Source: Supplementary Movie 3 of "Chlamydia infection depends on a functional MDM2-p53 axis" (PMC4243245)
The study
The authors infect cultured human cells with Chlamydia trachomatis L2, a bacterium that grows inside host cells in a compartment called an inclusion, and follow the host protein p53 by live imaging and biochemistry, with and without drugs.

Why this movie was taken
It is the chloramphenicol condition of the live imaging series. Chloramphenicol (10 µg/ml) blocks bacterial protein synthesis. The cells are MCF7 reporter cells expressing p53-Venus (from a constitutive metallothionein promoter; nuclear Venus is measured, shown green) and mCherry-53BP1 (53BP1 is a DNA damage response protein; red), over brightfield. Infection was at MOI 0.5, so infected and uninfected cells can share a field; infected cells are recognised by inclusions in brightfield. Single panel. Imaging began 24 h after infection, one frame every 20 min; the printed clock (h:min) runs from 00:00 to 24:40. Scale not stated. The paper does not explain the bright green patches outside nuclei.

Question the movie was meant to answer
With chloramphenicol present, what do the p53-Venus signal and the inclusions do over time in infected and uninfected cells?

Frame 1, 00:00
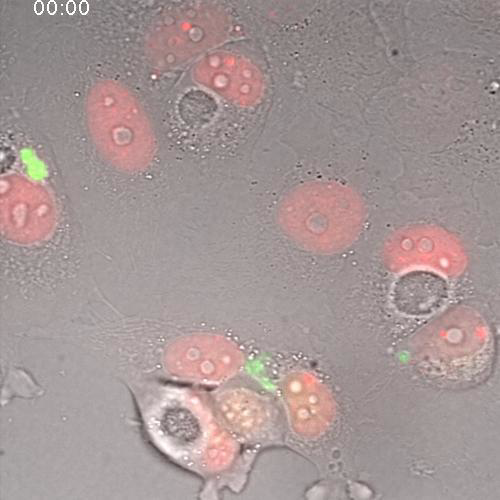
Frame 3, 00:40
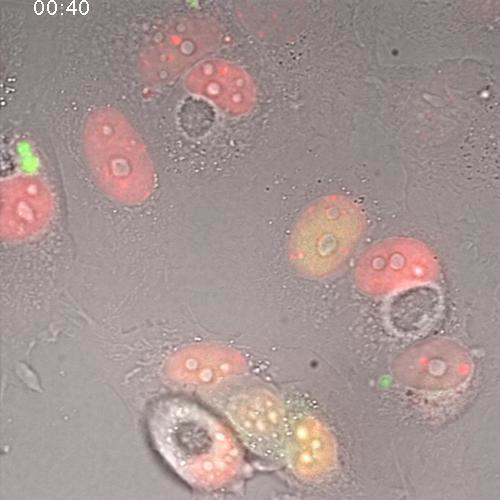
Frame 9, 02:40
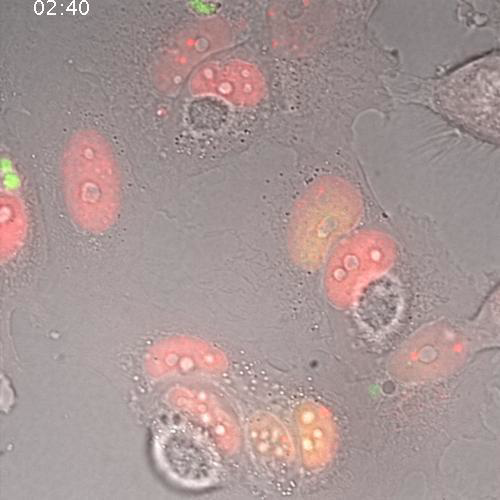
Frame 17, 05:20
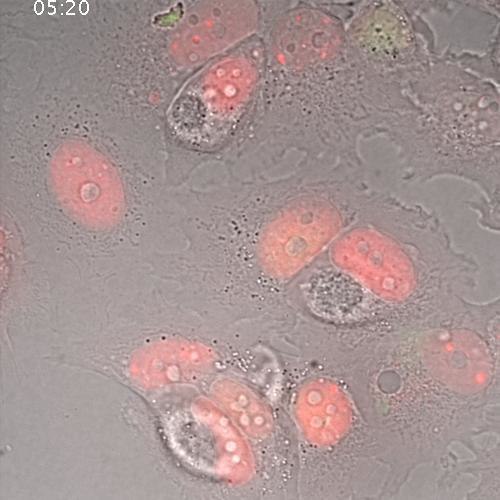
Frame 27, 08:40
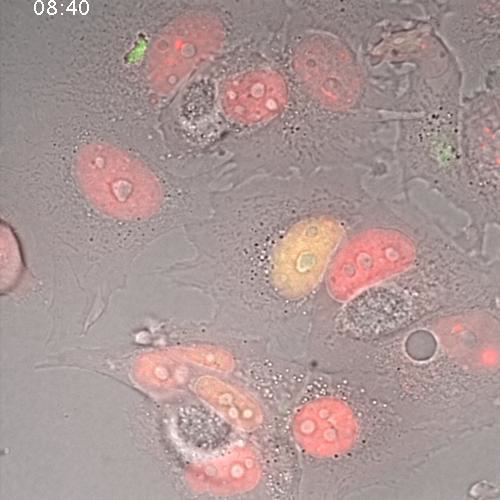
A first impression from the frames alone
Infected hosts stay p53-silent for a day although bacterial protein synthesis is blocked. Seen: neither surviving infected nucleus shows a clear Venus pulse in 75 frames, while the nuclei touching them turn positive, some repeatedly. The third infected nucleus stays silent until it dies. Known: chloramphenicol stops new bacterial proteins but does not remove those already made; MDM2 controls p53 stability. Inference: the low-p53 state may be set before 24 h and then held by long-lived bacterial effectors or by host signalling such as active AKT-MDM2, without further bacterial synthesis. Limits: three infected cells, and several uninfected cells were also silent for many hours.

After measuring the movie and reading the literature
Infected cells stay p53-quiet despite the antibiotic
In this movie three of three Chlamydia-infected cells kept the stress protein p53 low in an antibiotic that stops bacterial protein making, while four of five measured cells without visible bacteria switched it on; the source paper already reports and counts this.

What could not be tested comes first. No movie adds the drug before 24 h, labels bacterial protein synthesis, or combines chloramphenicol with Nutlin3a. So when the low-p53 state is set, and what holds it, stay open.

What is seen is real. In chloramphenicol, 3 of 3 infected nuclei showed no clear Venus pulse, while 4 of 5 other nuclei passed 20 units, reaching 40-75. The upper infected nucleus never exceeded 1.6 in 75 frames. The central one never exceeded 5.7 in 35 frames, before it rounded and died. The lower one is dim rather than silent: up to 16.5 early and 9-11 at the end, above its own inclusion. Strong mCherry with no green in the other two rules out bleed-through.

This field alone proves little. The counts give p = 0.07. One uninfected cell was flat for 10 h, and another was low for 16 h before it pulsed.

The other movies mostly agree. Without drug, 2 of 2 infected nuclei were low after frame 9, although one began at 20-29. With Nutlin3a, 2 of 2 infected nuclei reached 94-100, so infected cells can make the reporter. With the CPAF inhibitor, neither of 2 infected nuclei pulsed. Movie 4, at 48-88 h in chloramphenicol, is ambiguous: its one infected nucleus rises to 32 in step with a bright touching neighbour (r = 0.93), then fades while its mCherry falls fivefold. I withdraw it as clean support.

The best explanation is that infection drives MDM2-dependent p53 degradation and that this continues after bacterial synthesis is blocked. Phosphorylated MDM2 is up at 10 h and above control in drug, though fainter. The authors propose a host mechanism with AKT as candidate. Stable bacterial proteins are not excluded, since Hsp60 persists. The block may also be incomplete: the lower inclusion grew from about 40 to 50-55 px, against 45 to 80-100 px without drug.

None of this is new. The paper cites this very movie to say chloramphenicol did not rescue the pulses. Fig. 2c counts over 60 cells: about 75 % of infected and 8 % of uninfected cells had no pulse. Blots and primary cells agree. Its plot also shows that about a quarter of infected cells do pulse. A review I opened describes the same AKT-HDM2 route.

What is left is whether p53 returns as an inclusion fades. In 2 of 2 surviving infected cells the inclusion faded without a clear return, which is only a lead.

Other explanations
Chance or cell heterogeneity: not excluded by this field (p = 0.07; one uninfected cell flat for 10 h, another for 16 h), but the >60-cell count in Fig 2c is strongly against. 0.05. | Reporter not made or too dim in infected cells: 2 of 2 Nutlin3a infected nuclei bright, mCherry strong in the silent nuclei; not tested in chloramphenicol. 0.03. | Display, bleed-through or bleaching: against, in the main movie; a real concern in Movie 4. 0.03. | Incomplete block of bacterial synthesis: lower inclusion grows about 40 to 50-55 px but far less than untreated; Hsp60 reduced; 100 µg/ml still leaves p53 low. Bacterial labelling not done. 0.15 as a contributor. | CPAF already secreted: the CPAF inhibitor did not restore pulses in 2 of 2 infected nuclei or in the paper's text, but the peptide is toxic and recordings are short. 0.1 as a contributor.

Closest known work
Nearest: PMC4243245 (source; opened): same movie, same result, same inference, counted in >60 cells. Nothing is left as new except whether p53 recovers as single inclusions fade, which is not shown here either. PMC4574736 (opened, passages): review saying two groups found C. trachomatis activates PI3K/Akt, phosphorylates HDM2 Ser166 and degrades p53; same pathway, no chloramphenicol time-lapse in the passages read. PMC6456686 (opened by keyword; abstract): Akt phosphorylated through the developmental cycle and recruited to the inclusion; lipid transport, p53 found only in the reference list. Siegl et al. 2014 Cell Rep: seen only as a citation there and presumed to be the second group; not opened. PMC8218875 (not opened; abstract): Akt phosphorylation lower in persistent infection; not p53. PMC9692514 (not opened; abstract): MDM2 inhibitor with antibacterial activity.

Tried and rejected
Automatic watershed merged touching nuclei in the lower cluster, so hand-keyed discs were used. Glare test on the lower infected nucleus: a small real signal is likely, not a pulse. My earlier reading of Movie 4 as clean support came from 16 sampled frames; all 122 frames show a small rise in step with the neighbour and a fivefold mCherry loss, so it was dropped. My earlier statement that inclusions did not enlarge was by eye without a ruler; gridded crops show some growth of the lower one. Binucleate host (yellow nucleus over the infected cytoplasm late on): it starts in a separate outline with different mCherry, but is not settled late; if true, that infected cell would hold a p53-positive nucleus and count against the claim. First pass on Movie 5 crashed on frame size, redone. Not possible from the files: earlier drug addition, bacterial protein labelling, Nutlin3a with chloramphenicol. Four searches found no separate chloramphenicol-p53 live-imaging report.

